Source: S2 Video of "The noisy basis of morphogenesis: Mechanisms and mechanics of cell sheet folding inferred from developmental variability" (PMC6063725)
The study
Embryos of the green alga Volvox globator are a spherical sheet of cells that turns itself inside out (inversion) through an opening at the anterior pole, the phialopore. Cells are linked by thin cytoplasmic bridges. The authors film inversion, measure how it varies between embryos, and compare it with an elastic shell model.

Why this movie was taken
The model treats the phialopore in a simplified way, so the authors imaged this region at single-cell resolution during phialopore opening. Wild-type strain, untreated, embedded in low-melting-point agarose. Grey is chlorophyll autofluorescence (confocal, excited at 639 nm); there is no added label. Coloured dots mark selected cells followed by hand, and coloured lines are their tracks; some colours are used for more than one cell. Single panel. Z-stacks were recorded every 30 s over 1–2 h, but the time between the 11 movie frames is not stated and no clock is printed. Scale bar 20 µm.

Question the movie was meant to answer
How do individual cells near the phialopore behave, relative to it and to one another, during this stage?

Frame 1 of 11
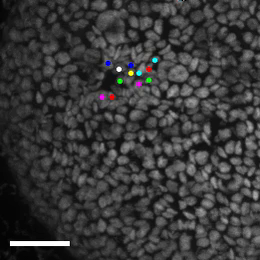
The anterior cap of a *Volvox globator* embryo is a single-layered sheet whose cells are tied together by thin cytoplasmic bridges. Each grey body is the chlorophyll of one cell; the bridges, and any cytoplasm outside the chloroplast, are unlabelled. Earlier work shows that cleavage leaves the flagellar ends facing inward, so the embryo must turn inside out. In this species the sheet first bends inward near the equator, then the phialopore widens and the anterior hemisphere peels back over the posterior. Programmed changes in cell shape, together with bridge position, bend and stretch the sheet.

The phialopore now appears closed or only just opening. The marked cells are crowded within about 20 µm, beside a dark gap only a few micrometres wide that is probably the nascent opening. Several cells around them look narrow and tightly packed, while those farther away are rounder and more loosely spaced, though viewing angle also affects these outlines. A few much larger cells nearby may be reproductive precursors, but chlorophyll alone cannot establish that.

No tracks have built up yet. They will test whether rim cells stay neighbours as the hole widens, or separate and rearrange, which would mean local connections must yield or be remodelled.

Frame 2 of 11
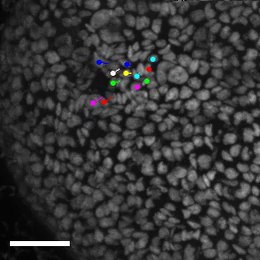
The anterior cap is spreading unevenly and the dark gap is widening within it. Marked cells bordering the gap moved about 2–3.5 µm, while those farthest from it, beside the large cell, moved less than about 1 µm. Because the movement is graded, whole-embryo drift alone cannot explain it. The motion is not confined to the rim: many rows back on one flank, unmarked cells moved just as far, about 3–3.5 µm, so the sheet there already retreats with its margin.

The gap shifted with its neighbours and widened slightly: marked cells on its opposite sides went from roughly 11 to 14 µm apart. This supports its being part of the opening phialopore. Unmarked cells on the two sides of the cap also moved apart, although tilt or flattening of the curved sheet could contribute.

Locally, one pair of marked cells at the gap separated from about 4 to 6 µm, whereas another pair on its far side stayed close. Stretching is therefore uneven, but the marked cells largely keep their relative order. Bridges may be pulling taut, sliding along the cells or giving way; chlorophyll cannot distinguish these.

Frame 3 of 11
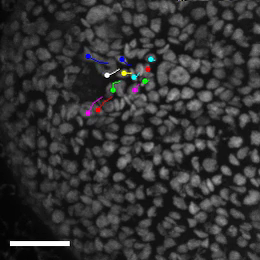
The phialopore is now clearly opening, and the sheet around it stretches mainly along its margin. The marked cells on opposite flanks each moved about 4 µm and separated from roughly 14 to 19 µm, while marked cells beside the large cell moved only about 0.5 µm. Between the flanks, the rim cells fan out in the same order, but gaps grow unequally: two neighbouring intervals lengthened from about 6 to 9 µm and 3.5 to 5 µm, whereas the close pair stayed about 3.5 µm apart.

A wider hole needs a longer margin, and here existing neighbours spread apart along it. Probably some bridges stretch, slide or break while others hold, although unmarked cells might also be entering the widening intervals.

Far from the hole, cells also spread and some dark spaces between their chloroplasts widen, consistent with stretching or flattening of the cap; some could be a focal-plane effect.

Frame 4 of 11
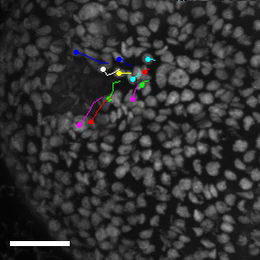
Phialopore opening continues, and strain along the margin now concentrates at one place. Marked cells on the opposite flanks moved roughly 4–5 µm and separated from about 19 to 24 µm. Within that arc, the interval that had only reached about 5 µm doubled to 10 µm, while its neighbours grew by less than 2 µm and the close pair stayed near 4 µm.

The split reaches back from the rim: marked cells one row behind it also separated, from about 4 to 7 µm, leaving a dark cleft open to the hole. Across it, one rim cell turned sharply, by roughly 70°: it had been edging toward the flank across the split and now moves with the opposite flank, still about 5.5 µm from the cell behind it. Probably a bridge-mediated link around the margin yielded or lengthened, so this cell follows its remaining connections; a turn caused by shifting tension alone is also possible.

Far from the hole, cells on one flank retreat by about 3 µm, largely as a group with their neighbours preserved, so the rearrangement of neighbours, though not the movement, is mostly confined to the rim.

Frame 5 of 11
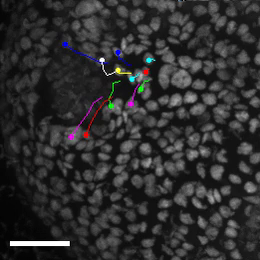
The phialopore is widening faster, and its margin now seems to lengthen by recruiting cells from the row behind. The outermost marked cells on opposite flanks moved almost 5 µm each and separated from about 24 to 31 µm. The two rim cells either side of the split went from 10 to 15.5 µm apart, and the cleft between them has merged with the hole. Cells that lay at the back of that cleft, which barely moved, now face the opening.

The rim cell that turned earlier kept moving outward with its flank. Across the split, its counterpart also retreated, closing on a second-row cell from about 8 to 6.5 µm. This sustained motion favours a lost or strongly lengthened link over a passing shift in tension, with the remaining bridges probably pulling each cell back into its flank; the bridges themselves are unseen.

Farther away, cells on one flank retreat by about 3 µm with neighbours intact, against about 1 µm on the other, so the sheet moves while its rearrangement stays local to the rim. Inside the hole a faint, finely textured surface can now be made out. It is probably the posterior hemisphere, which in this species inverts before the phialopore opens and comes to lie inside the anterior one (PMC3324393).

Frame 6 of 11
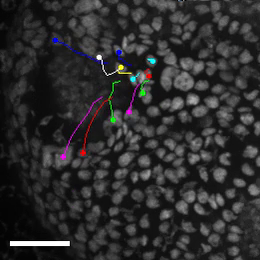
The phialopore margin now retracts most strongly on one flank, and the sheet behind it speeds up too. The two leading marked cells there travelled about 6 and 7 µm, against 3.6 µm for the outermost cell opposite, and those outermost cells went from 31 to 39 µm apart. Several rows behind the fast flank, cells shifted about 4–6 µm in the same direction with neighbours recognisable, up from about 3 µm in the previous interval. This suits a cap starting to peel back, although depth changes are unseen. The textured surface in the hole, probably the posterior hemisphere, is now exposed more widely, with a dark space between it and the unmarked lip on the far side.

Margin stretching has also spread. The previously stable close pair separated from 5 to 7 µm, and the original split grew from 15.5 to 21 µm. Bridges at a V. globator phialopore are reported to stretch along the rim to as much as 10 µm (PMC3324393), so one intact bridge probably no longer spans this split. At its back, a nearly stationary second-row cell still faces the opening, supporting recruitment into the margin. The cell that turned earlier drew away from its second-row neighbour, from 6 to 8 µm, so the pull into its flank probably persists. Meanwhile its counterpart and the second-row cell beside it stayed about 6 µm apart, suggesting that some connections hold.

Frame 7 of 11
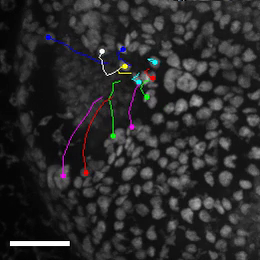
The phialopore margin now retracts on all its marked sides, fastest on the same flank, and the anterior sheet behind that flank follows. Its two leading cells moved 6–7 µm and the next two about 5 µm, against 2.4 µm for the outermost cell opposite. The outermost cells are now 46 µm apart. Behind the fast flank, cells several rows back travelled nearly 5 µm with neighbours recognisable, while those beside the large cell moved little over 1 µm. This fits a coherent sheet being drawn back, probably by bending farther away, with the rim carried passively.

The original split widened from 21 to 28 µm, and the second-row cell at its back, previously almost still, retreated 2.3 µm as a true margin cell. A second gap is growing there: the second-row cell that joined the fast flank separated from the cells behind the cleft, from about 8 to 11 µm. It moved in parallel with its flank partner, 6–7 µm away, so links within the flank probably hold while those across the gap yield or stretch.

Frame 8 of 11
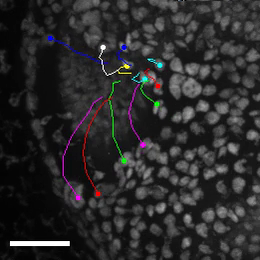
The phialopore now opens very asymmetrically: one flank accelerates while the other has nearly stalled. The four marked cells on the fast flank travelled 7–9 µm, against under 1 µm for the outermost cell opposite, yet those outermost cells still separated from 46 to 54 µm. The fast flank also turns toward the large-cell side, and cells many rows behind follow, by about 8 µm close behind the flank and 5–6 µm farther off, with neighbours recognisable. This supports a coherent sheet peeling back, although embryo rotation could contribute to the turn.

Margin lengthening is again local. On the unmarked far side of the hole, the lip has thinned to a strand mostly one cell wide. The original split grew from 28 to 38 µm and the second gap from 11 to 14 µm, where previously sheltered unmarked cells now face the opening. Behind the original cleft, one cell pair separated from about 5.5 to 9 µm, so the second row is splitting too. Within the fast flank, the leading pair stayed about 7 µm apart, and the next interval shortened slightly, from 15 to 14 µm. Probably most connections there hold, with bridges yielding or stretching mainly between coherent groups.

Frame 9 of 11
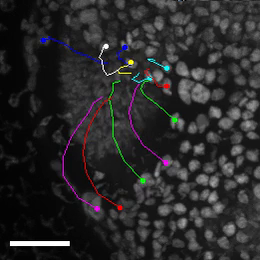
The fast-retracting flank is now drawing more of the sheet with it, and the main line of stretch has shifted within the phialopore margin. The marked cell from behind the original cleft travelled about 8 µm alongside its close unmarked neighbour, nearly matching the fast flank's 7–10 µm. The second gap therefore held at about 14–15 µm, while this cell left its former second-row neighbours, widening those distances from about 9 to 16 µm and 6 to 11.5 µm. Probably links on the flank side are transmitting load while those behind it stretch or yield; the second gap was not a fixed tear.

The outermost cell opposite moved 2.4 µm the other way, so its stall was temporary. The original split reached 46 µm. On the far side of the hole the single-file strand of lip cells is no longer continuous: the part next to the fast flank has gone from view, either parted or peeled out of the imaged depth. Cells rows behind the fast flank moved about 8 µm, and the large cells about 3 µm, consistent with broader peeling, although embryo rotation may add to the shared direction.

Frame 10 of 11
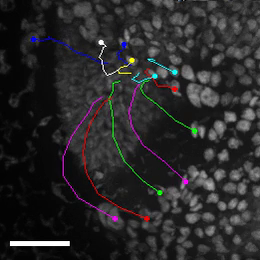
The anterior sheet keeps retracting as a connected flank, but stretch has now reached a link within the margin that had held. The two leading cells of the fast flank separated from about 7.5 to 10.5 µm, while the next interval shortened from 12 to 10 µm and the one after stayed near 9.5 µm. The four flank cells moved 7–10 µm, and cells many rows behind moved just as far, about 9–10 µm, with their neighbours preserved. That whole part of the sheet therefore moves almost as one piece, as expected if it is drawn back from farther away, though rotation could add to it.

The second gap widened again, from 14.5 to 17 µm, so its earlier pause was temporary. The cell from behind the original cleft moved 7.5 µm beside its unmarked neighbour, leaving one former second-row neighbour 22.5 µm away. The original split reached 54 µm, and the opposite flank retreated further. Little is left in view of the strand of lip cells on the far side. Narrow rim cells lie along the margin, suggesting stretching or an edge-on view. The textured mass beneath, probably the posterior hemisphere, has grown steadily more exposed; its small, densely packed bodies would suit the slender cells of an already inverted sheet.

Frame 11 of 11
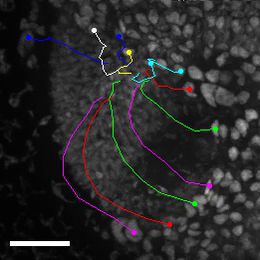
The phialopore margin keeps lengthening by splitting into groups, and a new split now forms where a second-row cell had become a margin cell at the back of the original cleft. That cell turned by roughly 80° and moved 4.5 µm with the opposite flank, which itself sped up: the unmarked sheet there moved about 3.5 µm, against 2 µm before. Its neighbours beside the large cells went the other way, so the intervals doubled from about 8 to 16 µm and grew from 7 to 10 µm. This resembles the earlier turn of a rim cell, and probably reflects another bridge link yielding or lengthening.

The fast flank moved 8–12 µm, and cells rows behind it about 8–9 µm with neighbours preserved. Within it, neighbours remain about 8–12 µm apart, whereas the original split reached roughly 67 µm. The opposite flank held together less well: its outermost cell is 22 µm from the next marked rim cell, a pair that began 4 µm apart. More of the probable posterior hemisphere is exposed, as expected if the anterior sheet is peeling back over it.

Across the movie, margin cells thus neither stay evenly linked nor scatter: groups retract, gaps open between them, and cells from behind join the rim. The bridges themselves remain unseen.

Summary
A *Volvox globator* embryo turns inside out as programmed cell-shape changes bend a bridge-linked cell sheet. In this species the posterior half inverts first, and the anterior part then peels back over it through the phialopore (PMC3324393). The movie covers this opening; times are frame numbers because the interval is not stated. In frame 1 the marked cells crowd beside a narrow gap, with the outermost pair about 11 µm apart. Through frames 2–5 the margin stretches unevenly, one interval splits in frame 4, and cells from the row behind come to face the hole. Rows behind one flank retreat with it from the start, by about 3 µm per frame; from frame 6 that flank speeds up, and by frames 9–11 the sheet behind moves 8–10 µm per frame with neighbours preserved, so the rim is probably carried by bending farther away. In frames 8–11 this flank also turns toward the large cells, where embryo rotation may contribute. The unmarked lip on the far side thins to a single file of cells by frame 8 and is mostly gone from view by frame 10. The probable posterior hemisphere shows through the hole from about frame 5. By frame 11 the outermost pair is about 74 µm apart and the original split has grown from 4 to 67 µm.

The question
Cells at the phialopore retract with its margin but do not stay evenly spaced. Groups move together while gaps open between them. Frames 3–5 show the first split and exposure of the second row; frames 7–9 show further splits and marginal recruitment; frame 11 shows another. Within the fast flank, neighbours are about 8–12 µm apart at the end, so they stretched far less than the split did; on the opposite flank one interval grew from 4 to 22 µm. The movie answers clearly how the marked cells move and rearrange, but only partly why. Bridges are unlabelled, so sliding, stretching and breaking cannot be seen directly. Bridges along the rim are reported to reach up to 10 µm (PMC3324393), so the widest gaps probably no longer hold a single intact bridge. Depth and possible rotation limit the distances in this one embryo.

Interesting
1. Cells on the margin turn sharply, by about 70–80°, when a gap opens beside them (frame 4, again frame 11). This could be recoil after a bridge link yields. Moderately confident in the motion, less in its cause. Test: label membranes or use electron microscopy to see bridges, and cut single links by laser to compare the recoil.

2. The margin retracts asymmetrically: the fast flank's outermost cell ends about 46 µm from its start, against 28 µm for the one opposite. The first split may release one side, or the embryo may rotate. Low confidence in an intrinsic asymmetry. Test: reconstruct whole embryos in 3D, subtract rotation, and compare many individuals.

3. Two large cells stay adjacent, and marked cells beside them initially move least. A local stiffening by large cells is possible but doubtful, because the outermost marked cell of the fast flank also sits in a cluster of enlarged cells and travels among the farthest; distance from the initial gap may explain more. Low confidence. Test: map splits relative to large cells across embryos, confirm their fate, and ablate individual ones.

